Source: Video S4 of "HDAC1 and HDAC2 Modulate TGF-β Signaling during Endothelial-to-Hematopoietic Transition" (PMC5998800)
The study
The authors use mouse embryonic stem cells and mouse embryos to ask whether the histone deacetylases HDAC1 and HDAC2 matter when hemogenic endothelium, a specialised endothelium, turns into blood cells (endothelial-to-hematopoietic transition).

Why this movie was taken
It belongs to a set of three (wild type; double knockout; double knockout plus the TGF-β receptor inhibitor SB43). The frame label reads "Hdac1/2 double knock out", so this should be the 4-OHT condition without SB43; the published caption covers the whole set and mentions SB43. FLK1-positive cells sorted from day 3 embryoid bodies of the Hdac1/2 lox/lox line were plated in blood-promoting (Li-Blast) medium with 4-OHT to delete both genes. IncuCyte imaging began a day later, one frame per hour. Single greyscale transmitted-light panel, no fluorescent marker described. Printed clock: day 0, 0:00 to day 1, 8:00, probably counted from the start of imaging. Scale bar 300 µm; field 1.32 x 1.13 mm. The red circles were added by the authors; their meaning is not stated.

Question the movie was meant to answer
How do the number, shape and attachment of cells lacking both genes change over time in this culture?

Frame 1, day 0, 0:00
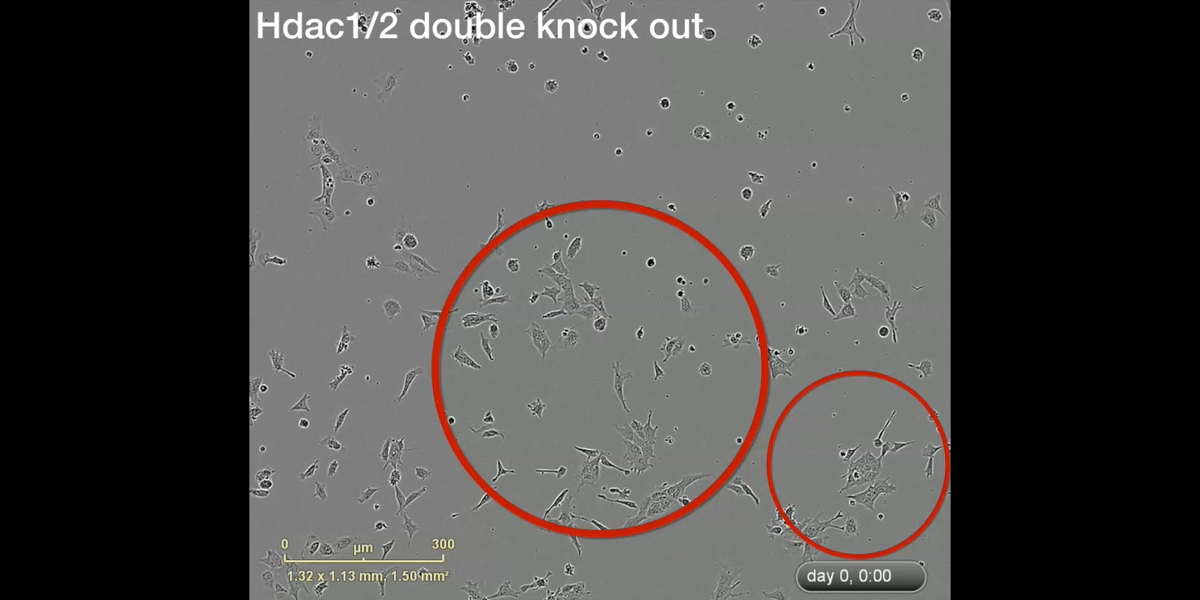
These cells descend from FLK1-positive mesoderm, which in this kind of culture forms endothelium, some of it hemogenic. Hemogenic endothelial cells normally grow as flat, cohesive, adherent sheets, then switch off their endothelial programme, loosen their junctions and matrix contacts, round up and release blood progenitors. HDAC1 and HDAC2 are the catalytic subunits of corepressor complexes such as NuRD, Sin3 and CoREST, which remove histone acetyl groups and help silence genes. Deleting both asks whether the switch, or survival itself, needs that activity. Since 4-OHT was added about a day ago, recombination is probably well advanced, but residual protein may persist, and this movie cannot show either.

At present the population is sparse and mostly unconnected. Many cells have attached and spread into spindle or star shapes with thin protrusions, so adhesion and cytoskeletal polarity are working. A few have joined into small, flat islands with closely apposed cells, as in both circled areas, consistent with early endothelial colonies. Scattered among them are round, refractile cells and small, dark or knobbly bodies. Some are probably dying or never attached; shape alone cannot identify blood cells, and no clear cluster of round cells is budding from an island.

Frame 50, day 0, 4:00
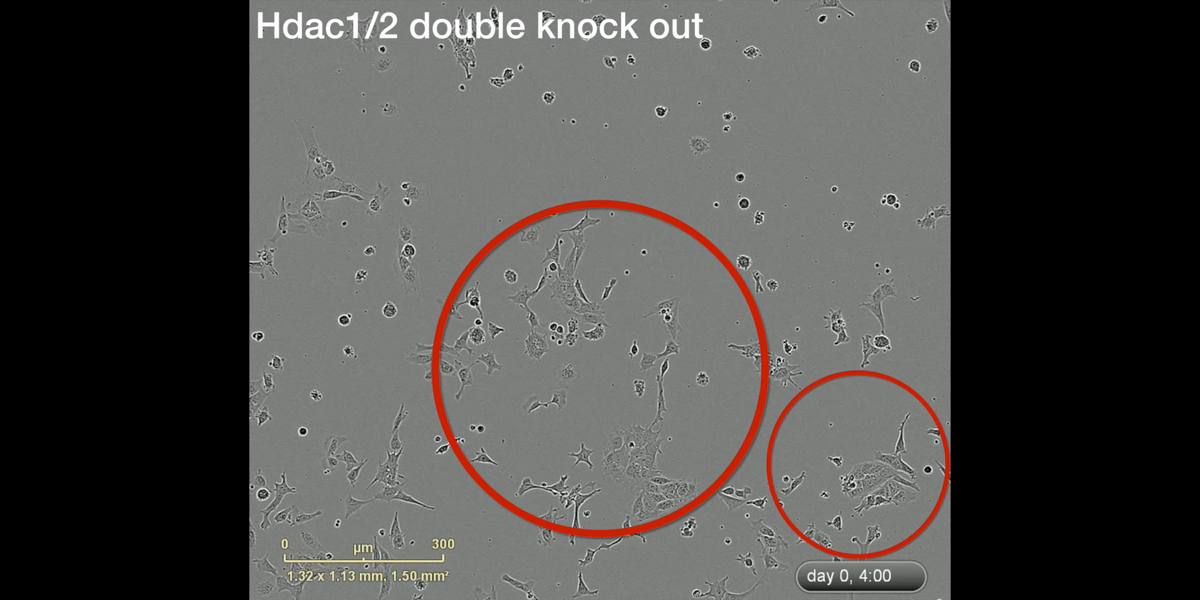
The adherent cells are crawling and sorting into tighter contacts, so motility and cell-cell adhesion still work despite the deletion. Spindle and star-shaped cells change outline and position from one hour to the next, as expected of actin-driven protrusion with integrin attachments being made and released. The large island low in the main circle has become a flatter, more closely packed sheet, and the one in the smaller circle has also drawn together, while the upper island has stretched into a strand with neighbours touching its edges. Junctional cadherins, probably VE-cadherin if these are endothelial, would stabilise such contacts, but they are not visible here.

Beside the upper island, several small round bodies now sit together. They could be cells rounding up, dividing or fragmenting; their uneven sizes make some death plausible, and one hourly image cannot show budding. Attached cells show no obvious overall loss, so any requirement for HDAC1/2 in their survival has not yet become apparent.

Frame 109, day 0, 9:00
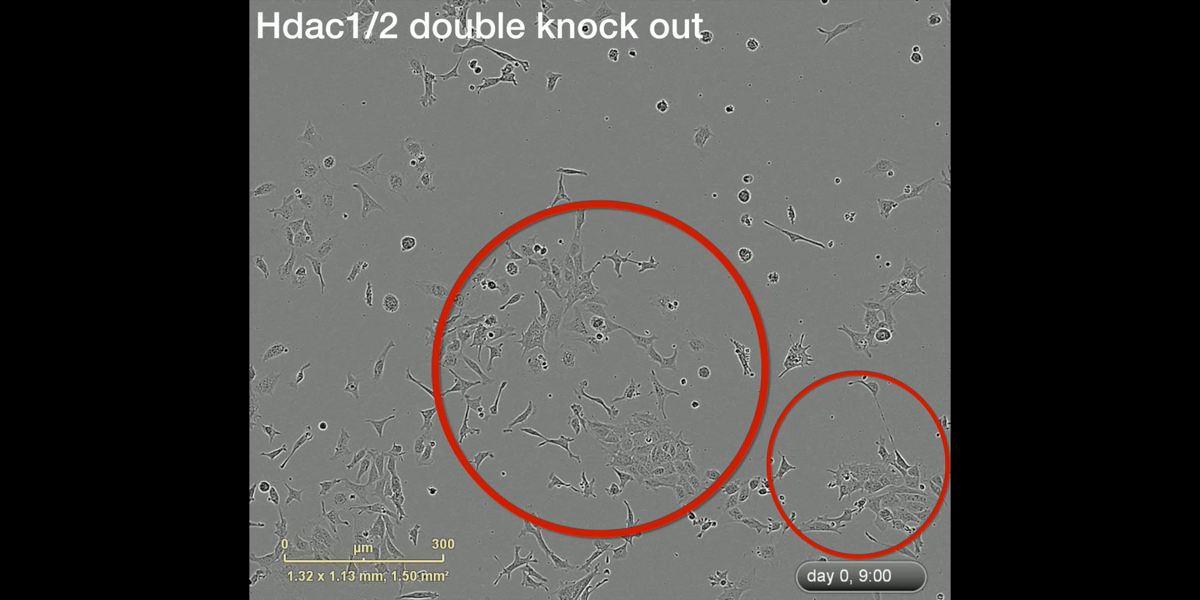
The attached population is expanding: flat and spindle cells are more numerous, especially around the upper island and to the left of the main circle. Division is the likely main source, although late-spreading round cells and crawling neighbours could contribute, and hourly frames do not let me follow individual mitoses. In ES cells, losing both enzymes eventually impairs proliferation and chromosome segregation. Here, existing acetylation patterns, transcripts or residual protein may still be carrying the cells.

The lower island has broadened into a cohesive sheet, and the island in the smaller circle has also enlarged, with one cell outside it connected by a long, thin process, probably a trailing tether. Between islands, elongated cells keep changing shape and neighbours, so cohesive and migratory states coexist.

The round bodies beside the upper island dispersed within an hour, which weakens the case for a growing blood cluster there; they may have respread, drifted off or died. Scattered round cells persist, but no sheet is visibly converting into them.

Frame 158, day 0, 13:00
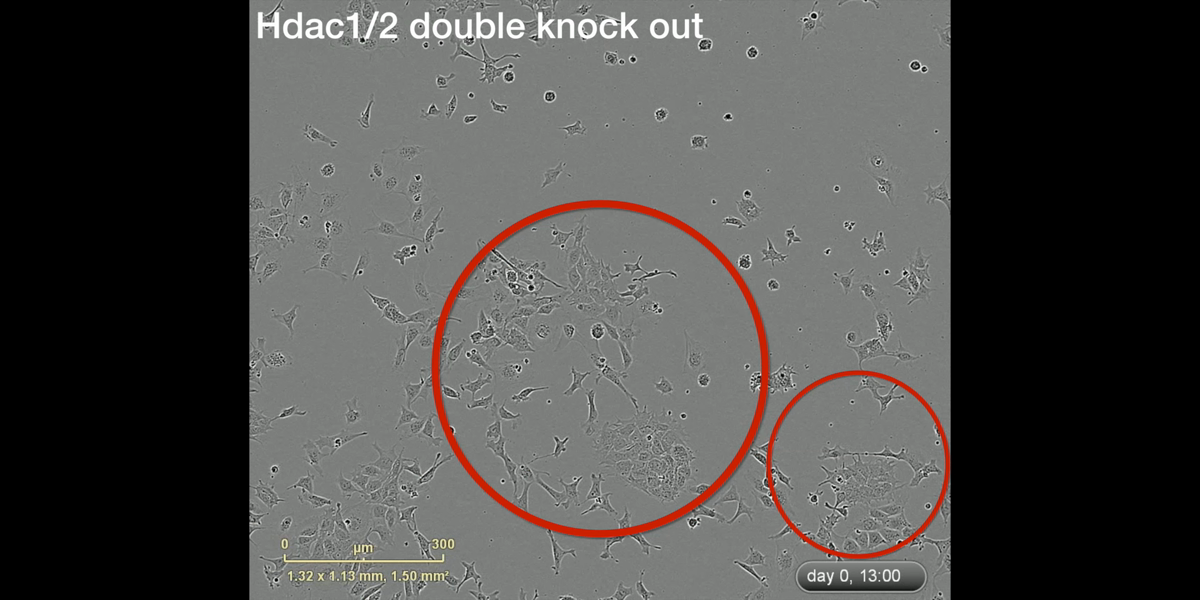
The culture is reorganising more than growing: attached cells keep migrating, while the cohesive islands hold together and show no release of blood-like cells. The lower island in the main circle remains a flat, closely packed sheet of similar extent, its margin now more distinct from the spindle cells around it. This segregation probably reflects stronger cadherin adhesion within the sheet than between the loose cells, whose shapes and neighbours change hourly. In the smaller circle, the long process was gone within an hour, as expected of a transient tether, and elongated cells now line the island's upper edge.

Near the upper island, cells have gathered into denser groups with several round cells on or beside them. One large, granular round cell stays there throughout, too long for ordinary mitotic rounding; it could be blood-like, arrested or dying. Neither widespread detachment nor collapse is evident, so losing HDAC1/2 has not yet visibly compromised adhesion or motility.

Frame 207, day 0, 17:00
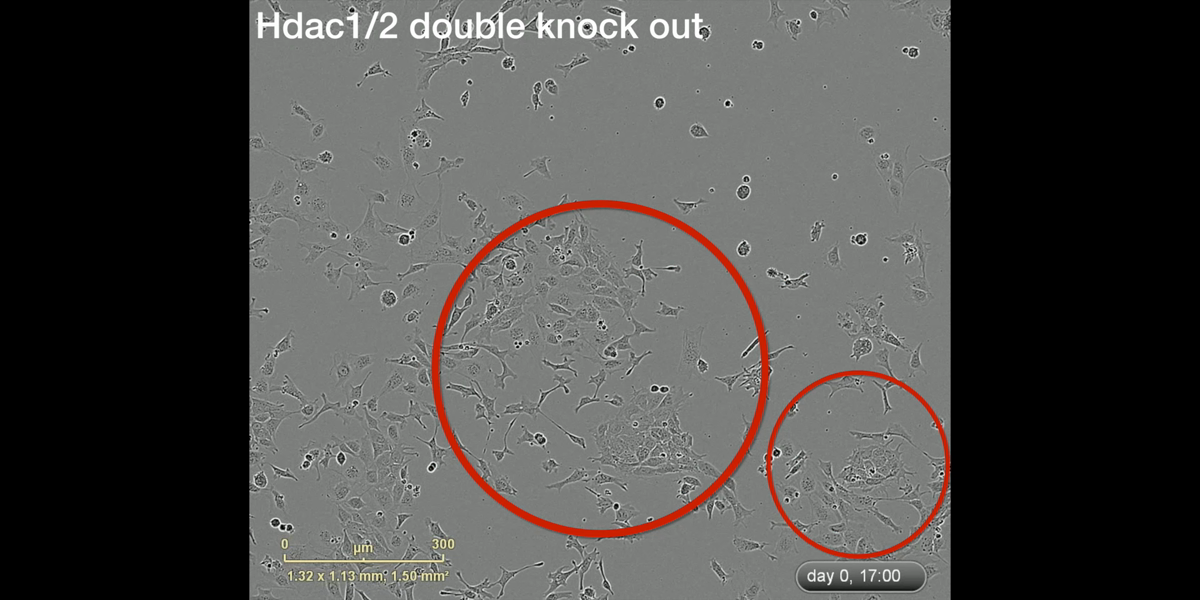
Attached cells are probably still dividing, and they are still spreading, so deleting HDAC1/2 has not visibly halted the cycle throughout the culture. Paired round, refractile cells appear within the lower sheet at 15:00 and, as a joined pair of equal cells, at its upper edge at 17:00. The first pair is gone an hour later, which suits mitotic rounding followed by respreading, although death can look similar.

The large granular round cell near the upper island kept its place through 14:00, when a smaller, smooth round cell lay just below it. By 15:00 a spread, polygonal cell with a clear outline occupied the large cell's place and the smaller one had flattened too. Re-attachment after many hours of rounding is therefore likelier than a slow division, and rounding in this culture is not necessarily a step toward death or blood.

The upper groups have flattened and joined into a broader, loosely cohesive layer, probably through division, crawling and new cell-cell contacts. The lower sheet holds together, now with spindle cells along its lower edge and more small round bodies on or within it. The smaller circle's island is more compact, with flat cells spread below. Neither island shows a persistent, growing round-cell cluster, so blood emergence remains unproven.

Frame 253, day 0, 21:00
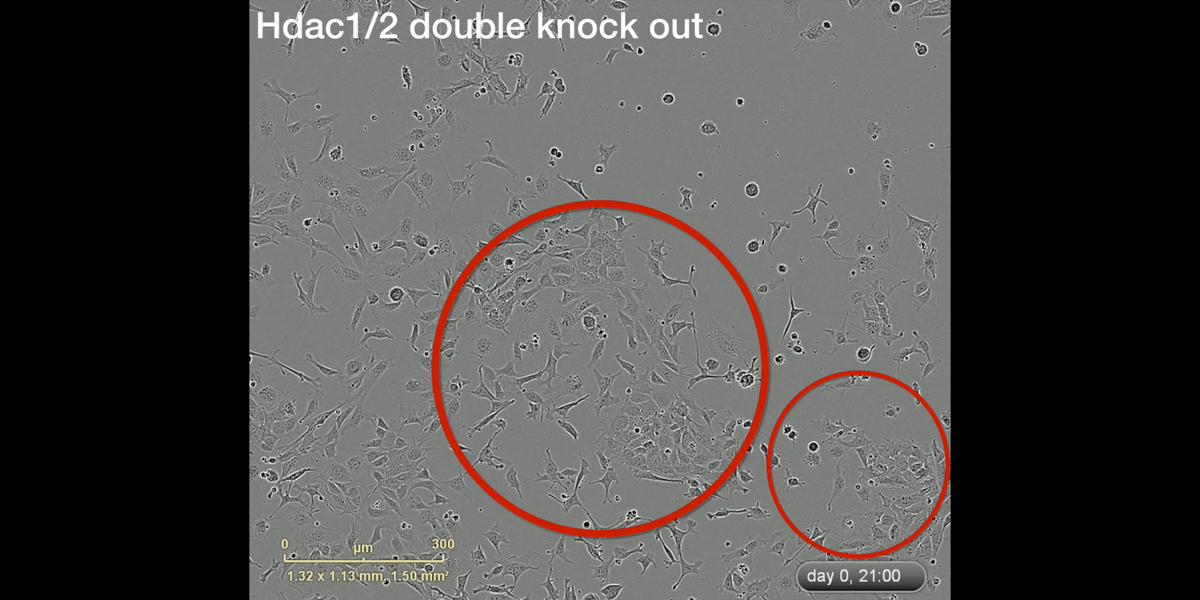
The mutant culture is still filling in as an adherent layer: flat and spindle cells from the upper group have advanced toward the lower sheet, narrowing the bare gap between them, and the population left of the main circle is denser. Cells now occupy a little over half of the field, up from about 45% at 17:00. Continued division plus crawling would explain this, so proliferation has not visibly failed. The round pair at the lower sheet's upper edge was gone by 18:00, with neighbouring elongated cells close to its place, which fits mitosis, though detachment is possible.

At the main circle's right edge, a spiky, granular group of cells contracted into a clump by 18:00, partly respread at 19:00 and was round and refractile at 20:00; at 21:00 a round clump remains, touched by elongated neighbours. This group had tightened and spread again before, so reversible actomyosin contraction with loosened matrix contacts is the likeliest cause, although death or early blood transition could look alike.

The smaller circle's island has shifted rightward as a packed sheet, leaving sparser cells and a few round ones behind. Several isolated round cells above the main circle have stayed single, so they are not expanding like proliferating blood progenitors.

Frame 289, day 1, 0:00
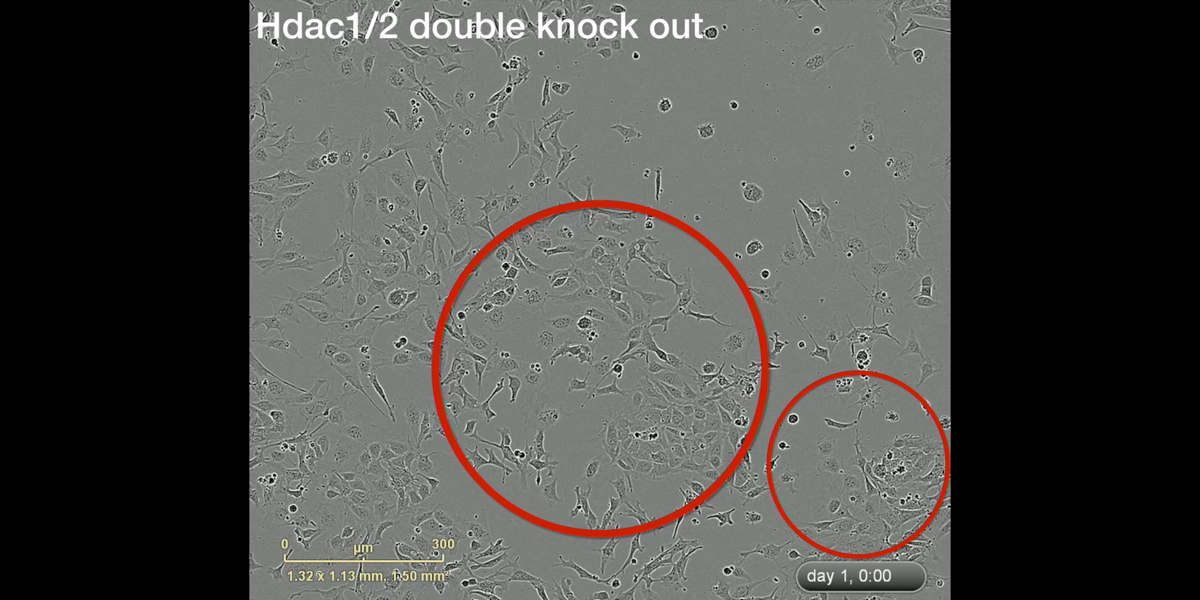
The mutant cells are still remodelling their contacts. Left of the main circle, long processes bridging neighbours at 22:00 are mostly gone by 0:00, while flat cells below have drawn into a small cobblestone patch. Actin-driven protrusion and junction formation therefore still work about two days after 4-OHT. The lower sheet remains cohesive. The upper layer has more open, elongated cells, and the layers inside the main circle cover about as much ground as at 21:00, so filling in has paused there although the field outside is still gaining cells.

The round clump at the main circle's right edge persists through 23:00, then gives way to spiky, attached cells. Respreading is likely, which weakens an early blood transition there, though detachment and replacement by neighbours are possible. At the upper layer's left edge, several cells have meanwhile drawn together into a raised, granular clump with a few round cells on its border, another small island contracting as a unit.

The smaller circle's island has contracted into a denser mass, with small refractile bodies of uneven size now on it. Fragmenting cells extruded from the sheet would fit, as would early rounding of blood progenitors; persistence and growth would favour the latter. The isolated round cells above still have not multiplied, and some look coarsely granular or blebbed, possibly through stress or dying.

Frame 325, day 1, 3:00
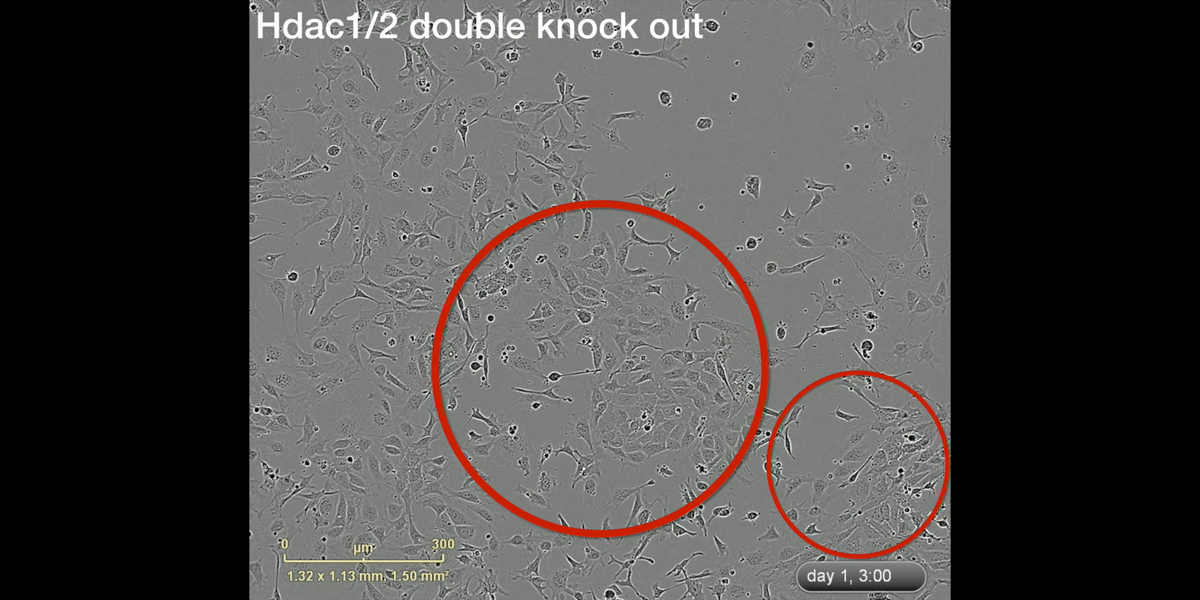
The adherent layer is closing up again rather than releasing cells. Flat cells now occupy much of the space between the upper layer and the lower sheet, so the pause at 0:00 was temporary. Crawling and respreading can account for most of this within three hours, with division perhaps adding some. Round cell bodies trailing long, thin processes suggest rear retraction or partial detachment while anchored.

In the smaller circle, the dense mass opened into elongated strands by 1:00 and flattened into a broader sheet by 3:00, with fewer conspicuous refractile bodies. That argues against a growing blood cluster there; cell debris or transient rounding fits better.

Just outside the main circle's upper left, a granular ball about 30 µm across that had stayed mostly round for half a day flattened by 1:00 into a spiky, granular patch. Prolonged rounding can thus be reversed by re-attachment. The clump at the upper layer's left edge, a raised group of several cells with round bodies at its rim, stays contracted.

A small group of round bodies stays on the lower sheet without clearly growing, and the isolated cells above remain single. Any loss is local, and sustained blood-cell production is still not apparent.

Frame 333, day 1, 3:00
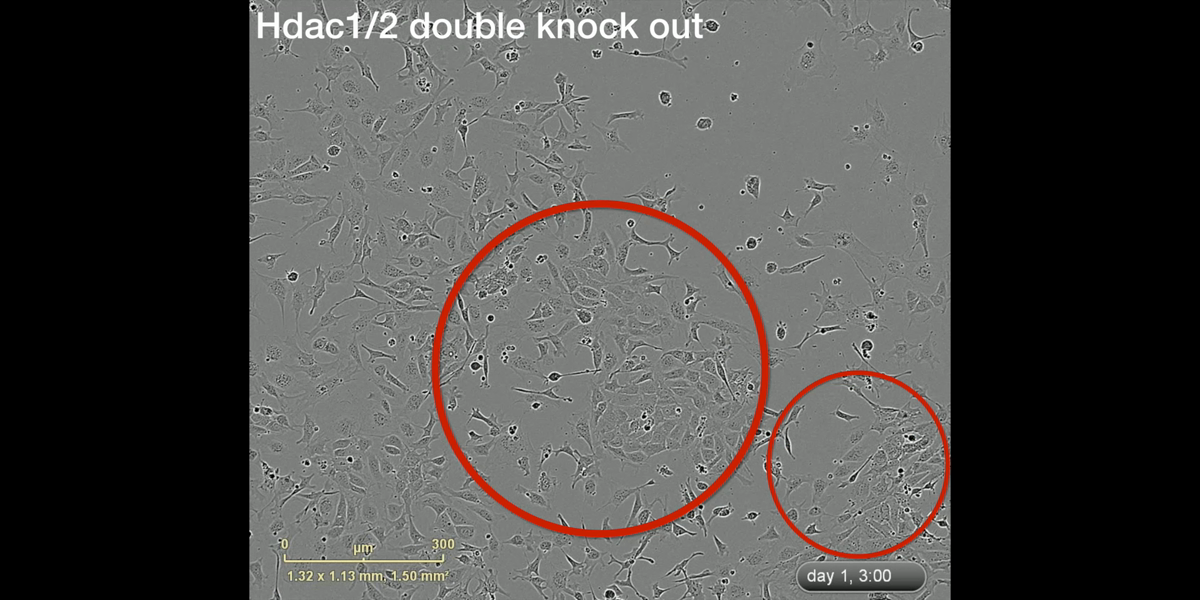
The cells have not visibly changed because no biological time has passed: the clock still reads day 1, 3:00 and the same hourly image is being held. This stillness therefore says nothing about slowed migration, arrested division or stable attachment in cells lacking HDAC1/2.

The held image does show the balance at this hour. Attached cells, both flat sheet-like and spindle-shaped, still far outnumber round ones. The round bodies are scattered singly or in small, uneven groups on and between the sheets, rather than in a large cluster of similar cells. That fits my earlier reading of an adherent population that survives with local stress or death and no obvious blood output. A single time point cannot tell whether the round cells are dividing, dying or beginning the blood transition; that depends on whether they persist and multiply in the next hours.

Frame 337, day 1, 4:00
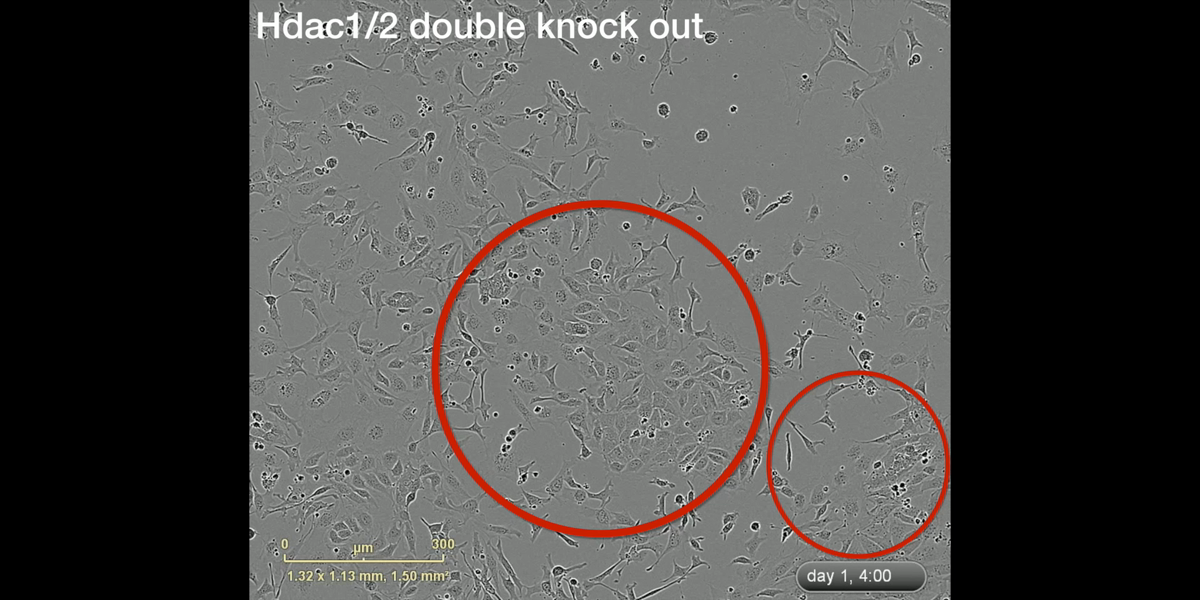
The mutant cells keep exchanging adhesion for rounding locally, one cell at a time, while the layer as a whole stays attached. Inside the main circle's left edge, the round bodies trailing thin processes at 3:00 have given way to spread spindle and star-shaped cells. Re-adhesion is likely, so what I read as partial detachment was probably often reversible, though neighbours may have crawled in.

Nearby, a broad, granular cell that already carried a knot of refractile bodies at 3:00 now has a short chain of them at its edge, the outermost still drawn out by a thin process. A dying cell breaking up, or one being handled by the flat cell beneath it, would fit this better than budding from a sheet. Uneven clusters also sit at the culture's left margin.

On the smaller circle's island, round refractile bodies are conspicuous again, now more than at 3:00. Some are fragments, but several are of similar size, so emerging round cells are as open as death there; without a death or lineage marker this is unproven.

The lower sheet remains cohesive, the knobbly clump persists, and the isolated round cells above have still not multiplied. Death may be rising locally, but one hour cannot establish a trend.

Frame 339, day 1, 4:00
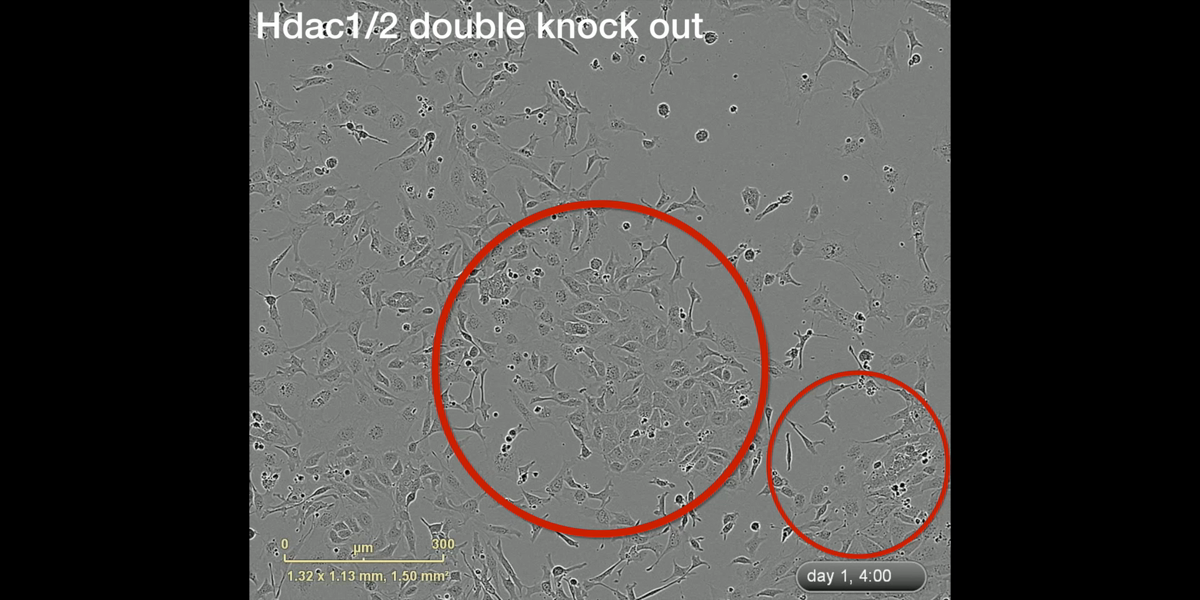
No biological time has passed: the clock still reads day 1, 4:00 and the same hourly image is held, so the unchanged cells say nothing about whether migration, division or death has slowed.

The held image does show that rounding and firm attachment coexist within the same patches. In the lower sheet and the smaller circle's island, small refractile bodies lie on or among flat, closely apposed cells, with no obvious large gap torn in the lower sheet around them. This would fit dying cells being squeezed out while their neighbours keep their junctions and close the space, as in other epithelial and endothelial layers, but a blood progenitor leaving hemogenic endothelium could look similar.

Two companion movies of the same study help. In the wild-type culture at this clock time, smooth, equal round cells already lie in grape-like clusters of a dozen or more beside the flat cells; nothing here resembles that. In a double-knockout culture with a caspase-3/7 reporter, many of the refractile bodies gathered on such sheets become caspase-positive. Death is therefore a likely fate for many of these bodies, whether or not they had begun the blood transition.

